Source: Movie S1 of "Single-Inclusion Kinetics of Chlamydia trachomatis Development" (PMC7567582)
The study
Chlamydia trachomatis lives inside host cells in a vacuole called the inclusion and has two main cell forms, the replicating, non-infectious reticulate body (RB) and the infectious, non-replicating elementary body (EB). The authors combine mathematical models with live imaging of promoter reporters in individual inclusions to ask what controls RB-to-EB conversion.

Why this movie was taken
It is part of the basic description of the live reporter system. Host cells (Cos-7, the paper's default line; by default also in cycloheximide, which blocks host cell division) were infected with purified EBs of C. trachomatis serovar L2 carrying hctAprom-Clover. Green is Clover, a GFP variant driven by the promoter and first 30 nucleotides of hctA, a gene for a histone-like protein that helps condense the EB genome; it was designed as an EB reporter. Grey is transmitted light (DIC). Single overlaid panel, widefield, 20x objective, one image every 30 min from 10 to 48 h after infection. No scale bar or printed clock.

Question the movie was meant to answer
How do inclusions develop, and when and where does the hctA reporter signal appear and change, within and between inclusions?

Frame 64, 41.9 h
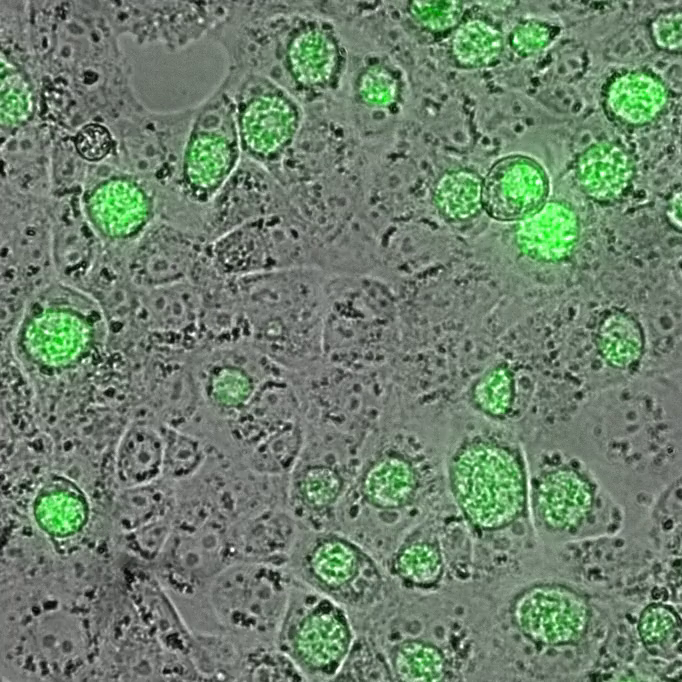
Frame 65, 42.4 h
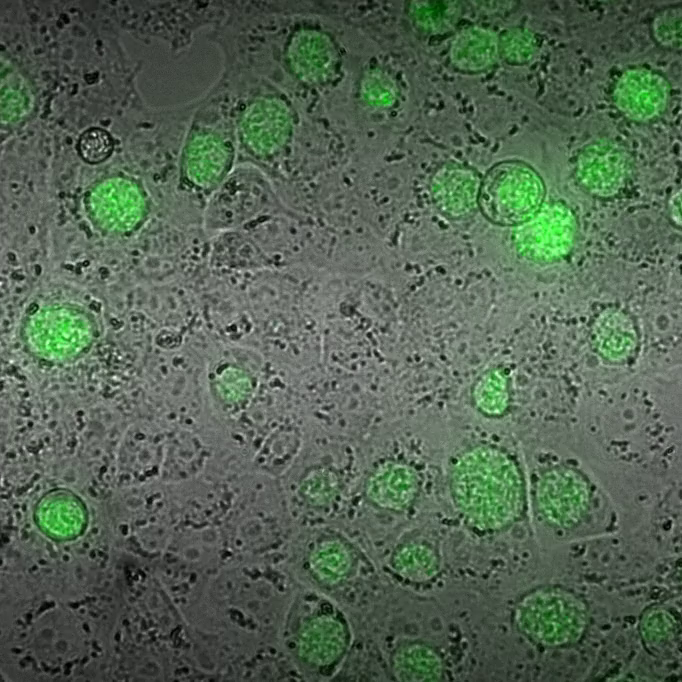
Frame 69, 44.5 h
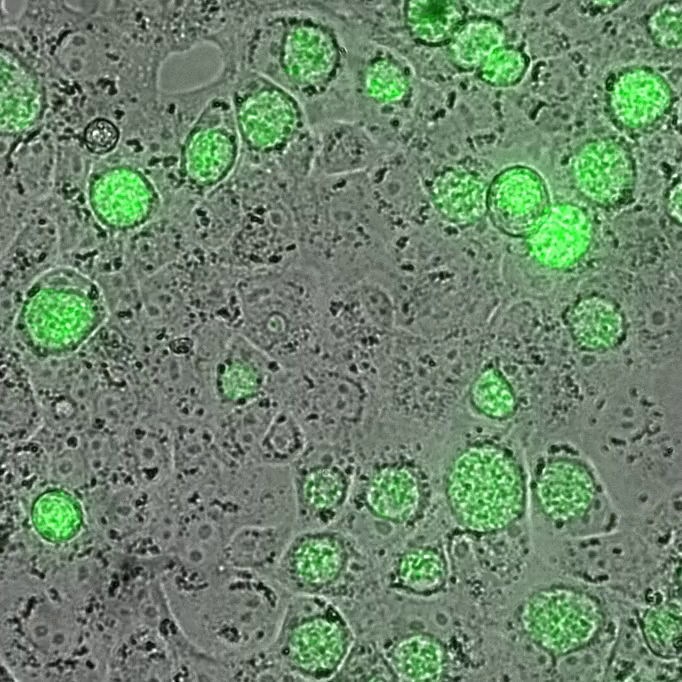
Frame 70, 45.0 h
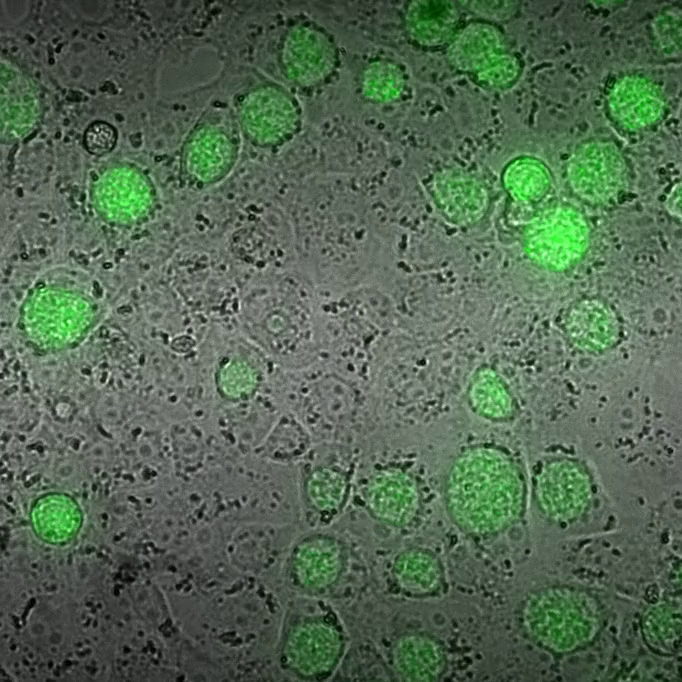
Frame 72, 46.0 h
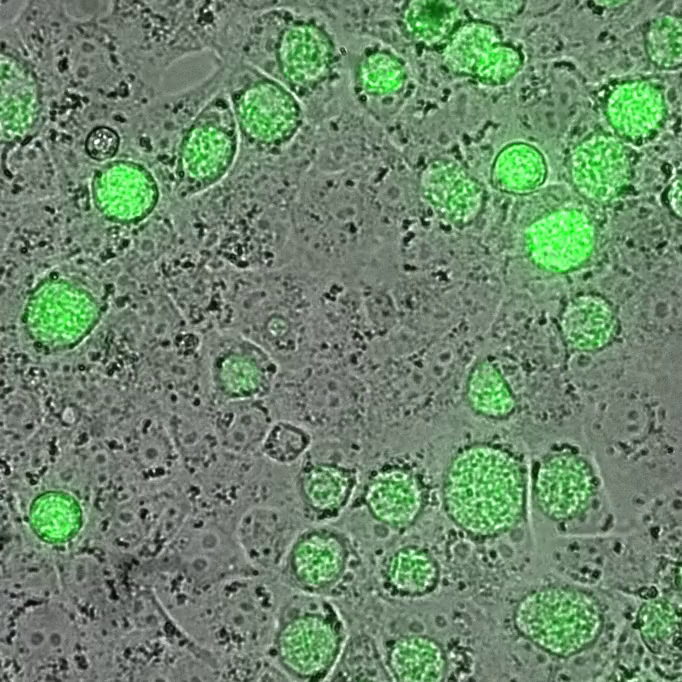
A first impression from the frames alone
Host cytoplasm is lost within one frame while the inclusion stays sealed, leaving a faint ghost-like outline. Seen: the host is a sphere with a clear granular rim from 40.4 to 44.5 h. At 45.0 h the Clover-filled inclusion is a compact ball with a granular, Clover-free body beside it. At 45.5 h that body is gone and only a faint rounded outline remains. Clover never spreads, and the ball stays sharp and slightly wider to 48 h. Known: in described lysis the inclusion membrane breaks before the plasma membrane, and extrusion pinches off a wrapped inclusion. Inference: the host part may have swollen and ruptured, or blebbed off, around an intact inclusion. That would be a host death with the reverse membrane order, or an extrusion that stalls on the sheet. The ghost outline is faint and could be refocusing.

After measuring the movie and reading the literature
Host cell body vanishes, bacterial vacuole stays compact
In one infected cell that had balled up, most of the visible host cell body separated and could no longer be seen within one to two hours, while the bacteria-filled vacuole stayed a sharp, compact, bright ball until filming ended.

What decides this cannot be tested here: no dye, no membrane marker, no stacks, 30 min between frames, and one event, in 1 of the 2 rounded infected hosts I followed. The observation is real; its cause is not shown.

A Chlamydia-infected cell usually ends in one of two published ways. In lysis, the bacterial vacuole (the inclusion) breaks first and the host's outer membrane follows 15-30 min later. In extrusion, an intact package pinches off and the host survives. This event looks like neither in full.

The host in the upper right is spread at 38 h, rounds up by about 40 h, and stays a smooth sphere with a granular, Clover-free crescent beside its inclusion until 44.5 h. At 45.0 h it is two-lobed: a bright ball with its own dark rim sits on a smaller, irregular granular body. At 45.5 h that body is gone apart from a pale cap stuck to the ball. By 46.5 h the ball is clean. The fitted outline shrinks from 31-33 px in radius to 24 px in one step, about half or more of the sphere's volume, then widens to 27-28 px. Mean Clover inside the ball shows no lasting fall, and its edge lies within a few pixels of the dark rim. The ball shifts by about 20 px while the field drifts by 0-2 px. Focus alone does not easily explain that.

Against this: integrated Clover dips (177, 164, 148) before recovering to 179-201, probably from neighbour overlap but not proved. The second rounded host also widens slightly and shows no split. The large faint arc may be the neighbour's edge.

At about 45%, a rounded, probably dying host split and its cytoplasmic part collapsed. At about 35%, this is an extrusion-like abscission whose remainder respread or is hidden by the very bright neighbour. Plasma membrane wrapped tightly round the ball would be invisible, so 'reverse membrane order' is not shown (about 15%). Clover sits inside bacteria, so its staying put proves only that they did not disperse.

Movie S2 has no transmitted light. The source text mentions only lysis 'of the inclusion or cell', and Figs 2 and 10 plot intensities; other figures were not opened. I score it a new case of a known kind. The deciding test is whether a membrane-impermeant dye enters the host lobe while the ball still excludes it.

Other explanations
1) Extrusion or abscission: the inclusion pinches off wrapped in plasma membrane, and the host remainder survives, respreads, or lies over or under the brightest inclusion. For: two-lobed shape at 45.0 h, sharp refractile rim, sideways movement, edge-like lines near the neighbour in 71-72. Against: the host was already a sphere, the remainder is not recognisable again by 48 h, and a pale cap is present. About 35%.

2) Apoptosis-like fragmentation in which the inclusion lobe is one membrane-bound piece and the other floats off. For: a small uninfected-looking cell elsewhere fragments and then persists as a refractile body; cycloheximide is the stated default. Against: no cluster of blebs here, and a residue remains in place. About 12%.

3) Refocusing or overlap only. For: widefield, 0.4 NA, variable focus. Against: sideways movement, a new smaller rim, same light setting, six frames of persistence. About 5%.

4) Ordinary lysis with the inclusion rupturing first. For: timing (after 36 h). Against: the inclusion does not collapse or disperse for 3 h. About 3%.

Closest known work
NEAREST: PMC6560402 (opened; passages): extrusion is a packaged release that pinches off the inclusion and leaves the original host intact, often with residual inclusion. Same: intact packaged inclusion and a two-lobed stage. What is left as new: the host had rounded completely first, and no host is recognisable afterwards, in one cell.

PMC5353685 (opened; passages): live imaging of C. trachomatis L2 exit; from about 36 h the inclusion ruptures first and plasma membrane integrity is lost 15-30 min later. Same: time window and fast host loss. Differs: there the inclusion fills with host GFP and collapses; here it stays compact.

PMC9318579 (opened; passages): summarises both exits - lysis as inclusion then plasma membrane, extrusion as release of the entire, intact inclusion.

PMC6748135 (opened; passages): time-lapse of infected cells forced into death by apoptosis inducers, with necrosis of inclusion-bearing cells. Differs: drug-induced, and the passages read do not give the inclusion's fate.

PMC5854415 (opened): extrusions counted as bodies free of host nuclei; no matching event in the passages read.
PMC2275732 (opened): C. pneumoniae in endothelium; membrane damage is in cells with dispersed bacteria, not with intact inclusions - the opposite association.
PMC12342332 (opened): inclusion damage precedes host death in a mutant.
PMC2040427 (id recalled as the original exit paper) was not available.

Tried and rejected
Automatic watershed tracking of the Clover ball merged it with touching neighbours (diameters jumping to 55 px), so it was replaced by circle fitting to the DIC rim and a Clover profile on the free upper side. Integrated Clover is reported but not relied on, because the neighbour overlaps before the event. Fits for frames 57-63 locked onto the inclusion edge and were not used for host size. The lower-left rounded cell as a second example: rejected, no separating body. Physical sizes not given, as there is no scale bar. Movie S2 as a replicate: rejected, no transmitted light. The first script failed on a missing module.

